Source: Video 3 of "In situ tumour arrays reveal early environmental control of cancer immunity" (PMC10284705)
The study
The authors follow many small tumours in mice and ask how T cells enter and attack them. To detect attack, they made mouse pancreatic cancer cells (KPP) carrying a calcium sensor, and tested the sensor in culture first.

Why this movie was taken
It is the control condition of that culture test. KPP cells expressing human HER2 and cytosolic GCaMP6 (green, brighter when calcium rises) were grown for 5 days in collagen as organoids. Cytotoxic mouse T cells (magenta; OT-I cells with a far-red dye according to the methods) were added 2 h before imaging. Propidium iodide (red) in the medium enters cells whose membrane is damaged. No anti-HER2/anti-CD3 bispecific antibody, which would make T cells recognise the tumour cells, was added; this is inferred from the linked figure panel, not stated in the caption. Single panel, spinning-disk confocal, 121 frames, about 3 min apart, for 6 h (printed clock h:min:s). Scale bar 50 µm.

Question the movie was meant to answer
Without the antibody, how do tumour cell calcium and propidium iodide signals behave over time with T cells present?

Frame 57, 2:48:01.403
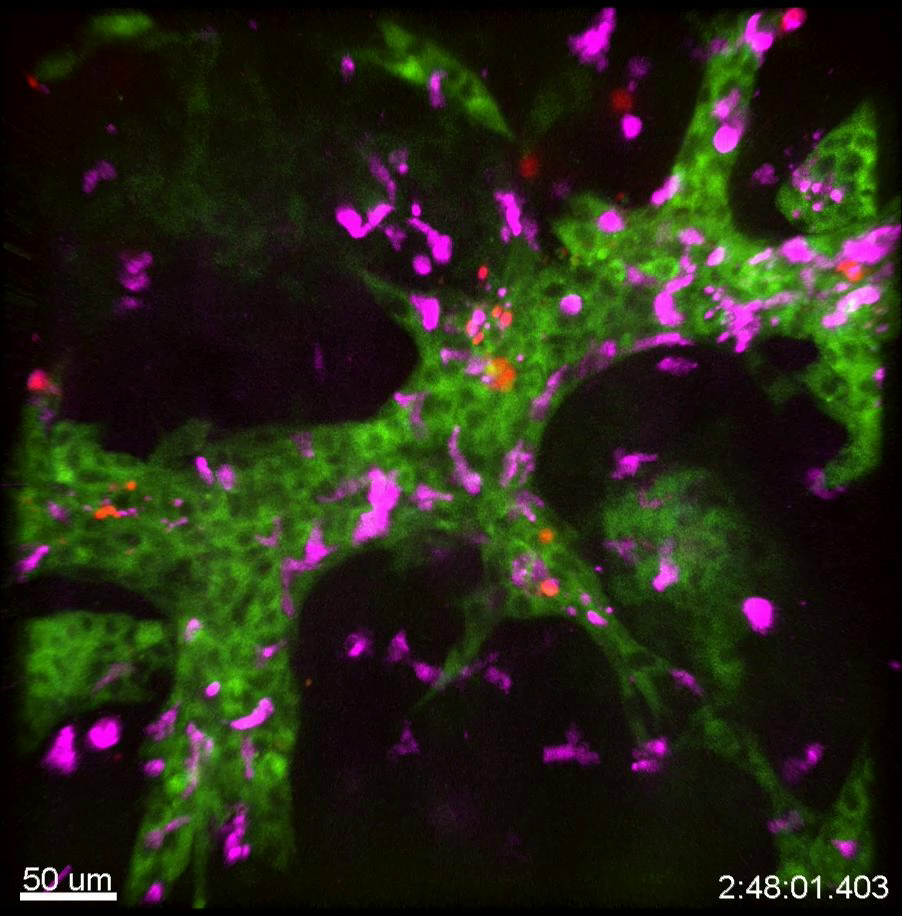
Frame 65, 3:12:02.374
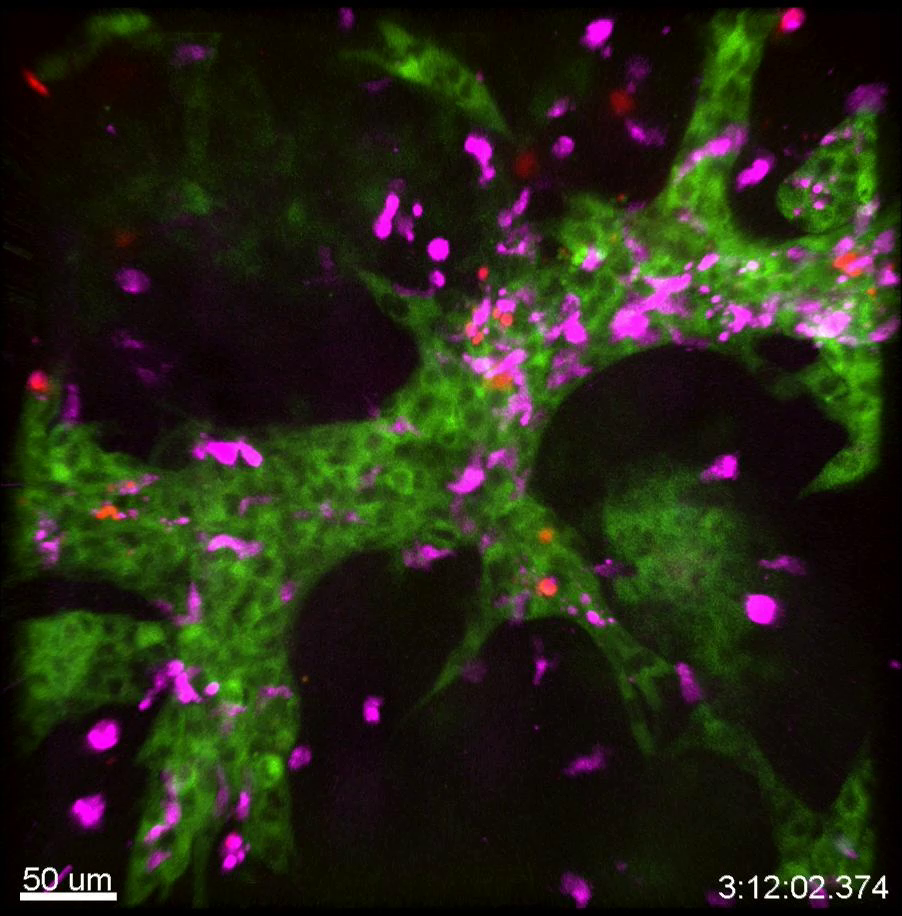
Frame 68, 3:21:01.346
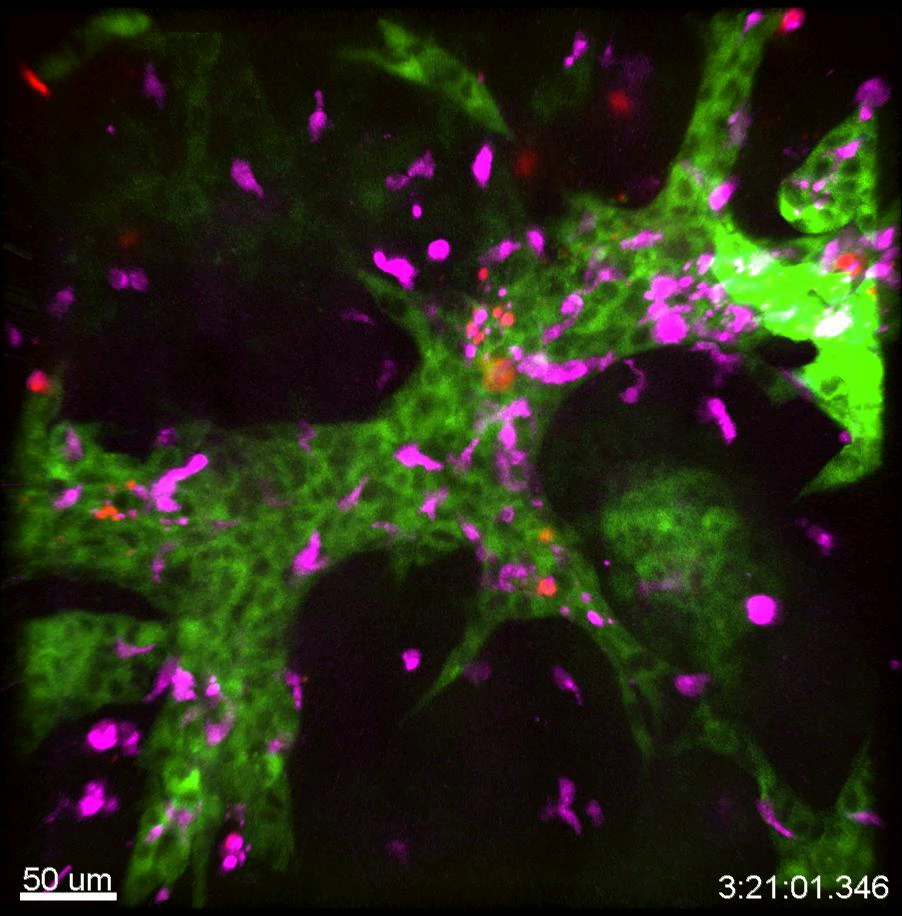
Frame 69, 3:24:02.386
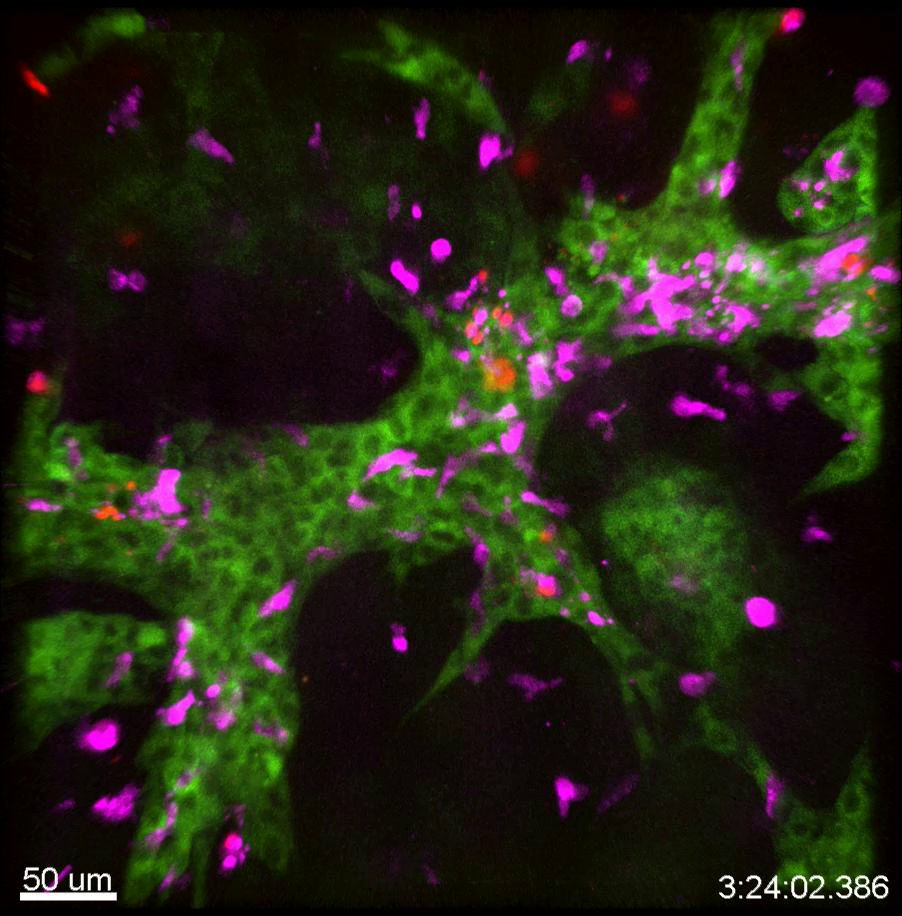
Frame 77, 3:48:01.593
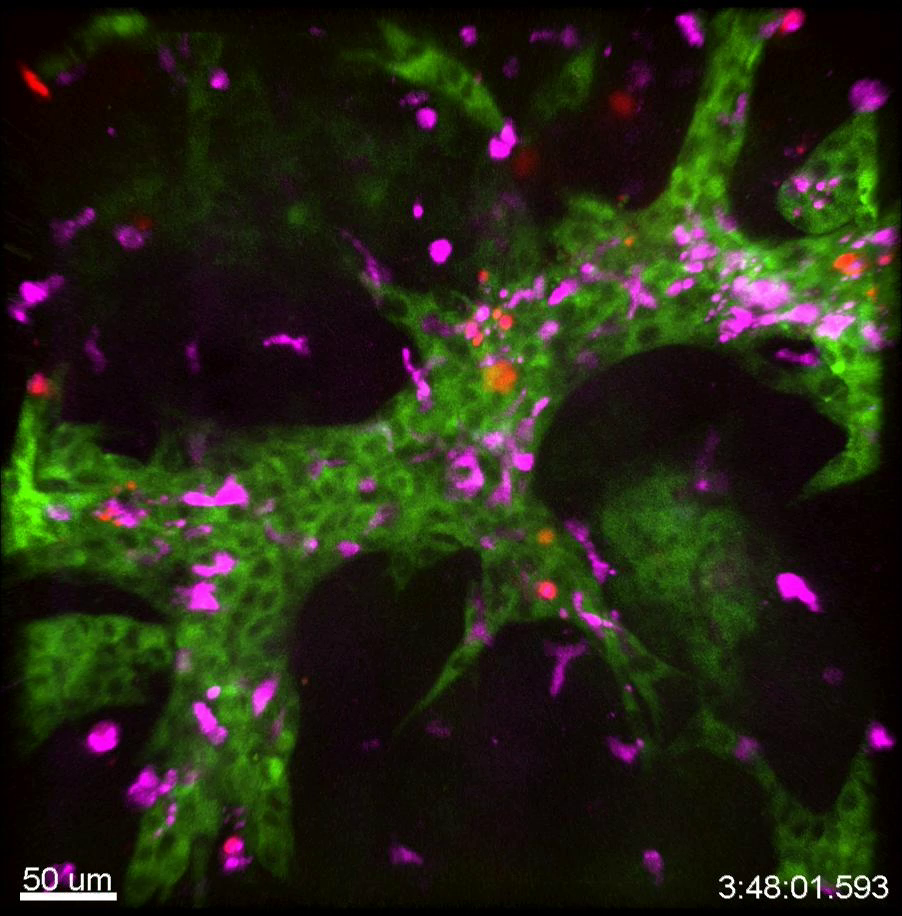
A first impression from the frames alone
A tumour calcium event over 100 µm long includes cells across a visible gap but stops at a sharp border beside the densest T cells. Seen: GCaMP6 is at baseline at 3:18, intense at 3:21 over a continuous stretch and the facing rim of a separate lobe, and near baseline at 3:24. The inner border is abrupt, and tumour cells under the adjacent T cell cluster stay at baseline. Established: epithelial calcium waves can travel through gap junctions or released ATP. Inference: crossing the gap favours a diffusible signal. The sharp edge suggests a local barrier, refractory cells, or T cells that degrade ATP (CD39 is a candidate). Such waves occur without the antibody, so they can confound calcium as a readout of attack.

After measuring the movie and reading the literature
Large tumour calcium flash, no T-cell barrier shown
In the no-antibody control, one 3-minute frame shows a calcium rise across about 130 µm of tumour and the rim of a touching lobe, but 10 of 10 outlined control flashes also have sharp edges where T cells are scarce, so a T-cell barrier is not shown.

What cannot be answered comes first. There is one image every three minutes, one plane of view, and no T cell-free culture or blocker, so the cause, origin and route of this event are untested.

The flash itself is seen. In frame 68 a patch of 5,054 µm², about 133 µm long, roughly doubles its green signal, together with the lower rim of the next lobe, and both are near baseline in the frames before and after. Other tissue stays at baseline, which argues against a lighting or focus fault.

The gap is narrower than described. Lobe and arm are apart only at the left end and abut further right, where the green field also ends. Mostly a barely responding strip of arm, about 15 µm wide, separates the lit patches. The rim fires in 2 of 121 frames, once with the arm and once alone. A shared cause is plausible, but contact, a hidden link or a diffusible signal all fit.

The T-cell border is weaker than described, though not excluded. In 10 of 10 outlined control events the signal drops to 0.07-0.27 of the inside level across border stretches with few T cells, so sharp edges do not need them. Tumour in the T-dense zone fired at frame 15, and T-rich parts of this very event lit up. For its footprint, T-cell enrichment outside is not unusual: 62nd percentile overall, 74th in the interior.

Some measurements go the other way. In frame 68 the T-rich edge is steeper than the T-poor one. With antibody this holds in 7 of 7 events, against 5 of 9 in the control, and T cells there favour the outside of interior borders (mean percentile 0.79). T cells steepen green gradients even away from events and inside antibody events, which explains part of it but perhaps not all. This is a lead about the antibody movie, not evidence for CD39.

The event belongs to a family: 15 events above 400 µm² in the control and 81 with antibody; above 2,500 µm², 2 and 14. That fits the paper's low and high captions and its non-zero control index. No burst of propidium iodide follows, though it climbs slowly later.

What remains is a caution, as inference: one flash can span many cells, whereas the source draws one T cell opening one tumour cell, so flash area need not count attacks. Bounded multicellular calcium events are known in fly discs, waves through coupled cancer cells after injury, and unspecific tumour calcium signals beside T cells.

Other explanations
1) T cells set the border in any way (blocking, bodies displacing tumour cells): about 15%; ATP degradation by CD39 specifically: about 3%, never measured here. For: dense T cells beyond the left edge, steeper T-rich edge, antibody-movie tendency. Against: 10 of 10 control events sharply edged where T cells are scarce; tissue in the T-dense zone fired at frame 15 (27% of zone); T-rich interior of this event lit; the frame 68 T-cell difference is not unusual for its footprint (62nd percentile all borders; 74th interior); T-rich tissue was active more often (1.58 versus 0.46 frames, a check, possible colour crosstalk).
2) A diffusible signal crossed the gap: about 12%. For: lobe rim and arm lit together; the rim is active in 2 of 121 frames, so chance overlap with one arm event is about 2%, calculated post hoc. Against: the tissues abut; the intervening strip barely responded; the same rim fired alone at frame 46.
3) Spread by contacts or gap junctions, partly out of plane or off field: about 45%, untested; one version of the best explanation.
4) Refractory cells at the left border: about 10%. No zone-wide firing above 8% was seen there between frames 15 and 68; brief events would be missed.
5) T-cell contact or residual attack as trigger: about 25%, overlaps 2 and 3. Isolated PI pixels in the footprint are 133 at frame 67, 284 at 70, 197 at 73 and 239-322 at 55-64, so no burst, but they climb to 513 by frame 121; the T-dense zone starts near frame 85. Late damage is not excluded.
6) Imaging artefact: under 3%.

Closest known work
Nearest biological pattern: PMC5317010 (opened), fly wing discs with calcium spikes confined to local groups of cells and waves that stop at tissue folds; waves gap-junction dependent. Same: bounded multicellular epithelial events. Differs: fly, no T cells, mechanism tested.
PMC10284705 (source, opened): same cells, reports low and high flashing, not the multicellular form.
PMC4496347 (opened): in coupled cancer cells a calcium wave from one light-injured cell is slowed by gap-junction blockers and suramin, so contact and ATP routes both exist. Differs: imposed injury.
PMC8410835 (opened): OT1 T cells and GCaMP6s tumour cells in 3D, perforin-dependent events told apart from unspecific fluctuations. Differs: single cells, fast imaging.
PMC7681101 (opened): short spontaneous calcium influx in B16 cells, prolonged when T cells kill.
PMC12153901 (opening only): review of intercellular calcium waves. CD39 search: no listed paper on T cells bounding calcium events.
Left as new: only the description that this control organoid has 2 flashes above 2,500 µm², one including a neighbouring lobe.

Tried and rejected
Same-frame T-cell enrichment outside borders: bright green can mask magenta, so neighbouring frames and the same footprint at other times were used; control mean percentile 0.40 (9 events), antibody 0.75 (8); restricted to interior borders 0.47 (9) and 0.79 (8). The antibody tendency therefore survives removing the organoid surface and is not explained away.
Edge gradient T-rich versus T-poor: control 5 of 9 steeper at T-rich (one by 0.2), antibody 7 of 7. My earlier phrase 'equally abrupt' was too strong.
T cells as local suppressors inside the event: dG on/off T-cell pixels 105/119 at frame 68; lower on T pixels in 5 of 10 measurable events, much lower in one antibody event (68/115).
Videos 5 and 6: the first detector gave zero although small flashes are visible, so it was discarded. A lower threshold finds brief Video 5 flashes, the strict ones at most about 20 µm, while Video 6 gives long merged objects from drift or steady bright cells that it cannot interpret; clips are short (about 15 min for Video 6) and use another microscope.
The outline set was chosen from the largest detections, so counts are not a random sample. Frame 31 and two more small events were left out of some tests.

